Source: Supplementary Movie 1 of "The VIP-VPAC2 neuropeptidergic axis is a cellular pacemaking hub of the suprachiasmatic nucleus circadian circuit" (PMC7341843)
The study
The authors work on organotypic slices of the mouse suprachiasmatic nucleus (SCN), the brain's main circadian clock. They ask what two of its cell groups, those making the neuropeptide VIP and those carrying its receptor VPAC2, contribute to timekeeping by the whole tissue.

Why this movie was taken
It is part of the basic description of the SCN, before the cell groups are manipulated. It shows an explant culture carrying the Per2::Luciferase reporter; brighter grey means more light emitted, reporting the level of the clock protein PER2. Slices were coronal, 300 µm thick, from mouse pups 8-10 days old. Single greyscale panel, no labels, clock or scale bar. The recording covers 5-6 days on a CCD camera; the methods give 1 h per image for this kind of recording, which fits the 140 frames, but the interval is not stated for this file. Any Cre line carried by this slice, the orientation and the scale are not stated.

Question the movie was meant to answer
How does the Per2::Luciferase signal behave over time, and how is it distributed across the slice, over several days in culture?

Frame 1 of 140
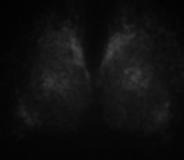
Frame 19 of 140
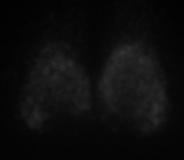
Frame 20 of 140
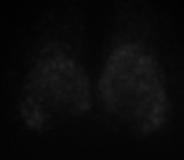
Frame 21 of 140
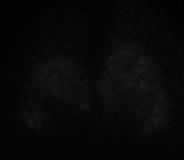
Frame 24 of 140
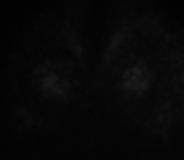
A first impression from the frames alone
Central clusters change rank: strongest PER2 in the trough, a dim patch at the crest. Seen: the paired clusters are the brightest or near-brightest tissue at frames 24-25, 48-52 and 72, and are visible at 1 and 128. At the crests (8-12, 36, 60) a dim patch in one lobe lies at about the same place, and the notes put the clusters about a tenth below their surroundings. The reversal recurs, so slow clearance alone or simply higher expression does not explain it; higher expression should also make them bright at the crest. Inference: the cells may have a shallow PER2 rhythm with a high floor, or the site may mix bulk-phase cells with a second group of quite different phase. Position suggests a central core subfield, but no marker identifies it and the background does not mention it.

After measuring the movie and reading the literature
Paired central clock patches brighten before their neighbours
In one slice of the mouse brain clock, a small patch in the middle of each half stays about twice as bright as its surroundings at all five daily low points and begins to brighten earlier, perhaps because some of its cells run hours ahead.

What cannot be tested comes first: this is one slice without resolved cells or markers, so whether the patch is a mixture of cells or one group with an unusual waveform stays open.

What is seen is firm. A compact patch in the middle of each lobe is 1.7-2.5 times brighter than its ring in 10 of 10 lobe-troughs, including four not used to draw the masks. Random discs elsewhere never exceed 1.03. The first reader's reversal is weaker: the patch is below its ring in 10 of 12 lobe-crests, but by 5% or more in only 5, and the dip fades to parity. Drift, frozen frames and display curve do not explain the trough, and saturation works against the crest dip.

The patch is also early. Its minimum precedes the ring's by 0.9-1.5 h in 10 of 10 lobe-cycles. Its rise at 20% of peak is 1.1-2.0 h earlier in 8 of 8, while the fall is 0-0.6 h later.

My preferred reading, at about even odds, is that some cells in the patch run hours ahead. A 10% component about 8 h early beats a lead plus constant floor in 8 of 8 lobe-cycles, and 0 of 45 random discs call for such a component. Lead plus floor gives only a 0.5 h early minimum. But the gain is modest, 1.4-1.5 fold in residual. The early component overshoots the trough lead. The excess light that climbs while the ring still falls, which I first thought decisive, is largely reproduced by lead plus floor. Reversed grain brightness fits shallow rhythms too. NMF groups the patch with the early dorsomedial lip, but also with a late part. The reader's first option, a high floor, therefore keeps about 0.3.

The source prints related images without discussing them in the passages read. Supplementary Figure 2 slice D, perhaps this slice, has an early central patch; A-C do not. Figure 4c shows a slice nearly black at 12 h, then a central patch and dorsomedial streak at 15 h. Figure 4d shows no clear patch, and none of 12 PER2 phase maps in Supplementary Figure 4 does. The feature is thus not general; plane of section may matter (untested).

A dimmer, lower-amplitude central SCN is known (PMC3017566). Left as new is that this patch is brightest at the trough and turns early. Cell-resolved PER2 imaging with GRP, VIP and calbindin staining in serial slices would separate the two readings.

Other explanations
1. One population with a high floor, shallow rhythm and small lead (reader's first option), about 0.3. FOR: most of the improvement over plain scaling (L 73.9 to 6.6, R 94.1 to 7.5); explains grain reversal and part of the rising excess. AGAINST: loses in 8 of 8 lobe-cycles; gives less than half the observed trough lead.
2. Phase spread or an asymmetric waveform without a distinct early group, about 0.15. FOR: wider at 20% of peak (17.0-18.2 h vs 15.4-15.9 h); late NMF loading. AGAINST: a symmetrically broadened ring fits worst of the five models in a check (10.5, 11.4); broadening + floor (4.7, 5.2, one more parameter) still loses. Width is not specific: the ventrolateral region is as wide (17.5 h) without being early. An asymmetric single-cell waveform was not tested and cannot be excluded.
3. Delayed astrocyte clock, about 0.03. Astrocytes are reported in antiphase to neurons (PMC9295834). A delayed source should add light on the falling side, where the excess is least (depends on assumed scale, tested 0.80-0.91).
4. More tissue or expression, below 0.02: plain scaling is the worst fit in a check.
5. Artefact, below 0.02: see checks.

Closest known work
Nearest: PMC3017566 (Evans 2011; opened by passages). A region in the central SCN is less bright than medial regions and has cells with lower-amplitude PER2::LUC rhythm; it cites earlier low-amplitude core reports. Same: central, dimmer, lower amplitude. Left as new: the patch is brightest at the trough, reaches its minimum about 1 h early and rises 1-2 h early.
PMC7341843 (source; opened): Supp. Fig. 2 D plots an early central patch and Fig. 4c prints one at trough; neither is described in the passages read. So the sight of it is in print; its floor, waveform and possible mixture were not found.
PMC4159586 (Pauls 2014; opened by passages): PER2::LUC clusters in wild-type slices; no such patch in passages read.
PMC5770461 (opened by passages): wild-type amplitude and phase maps, wave from dorsal medial lip; no such patch in passages read.
PMC9295834 (opened by passages): astrocytes in antiphase; a rival.
PMC12178279 (opened by passages): GRP cells mainly in core; ablation leaves PER2 damping unchanged; no spatial phase data read.
PMC8795536, PMC11918361 (opened by passages): nothing relevant found.
Foley 2011, cited by PMC4159586, did not come up in searches and was not read. Figures of these papers could not be viewed.

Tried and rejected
Went against my reading or gave no support: rising excess before the ring's trough is largely reproduced by lead + floor, so dropped as decisive. Extra bulk lead adds nothing to the early-component fit (lead -0.01, -0.04 h). Early component overshoots R trough lead. Patch peak-time SD is smaller (0.24-0.31 h) than the ring's (0.43-0.52 h), so no sign of local desynchrony at this resolution. Grain control imperfect: R ring reverses weakly, L ring does not; the patch and ring correlations overlap. NMF: one seed, non-unique; with 4-5 parts the patch still loads on the early part (2.7-2.9) but also on the late part (2.1-2.2) and lobes split. Crest dip fades and lies within the random-disc range. No early patch in 12 of 12 maps of Supp. Fig. 4.
Rejected: plain scaling, plain shift; symmetric broadening; saturation, drift, frozen frames, background choice.
Searches gave no paper describing the same patch; absence in these searches is weak evidence.

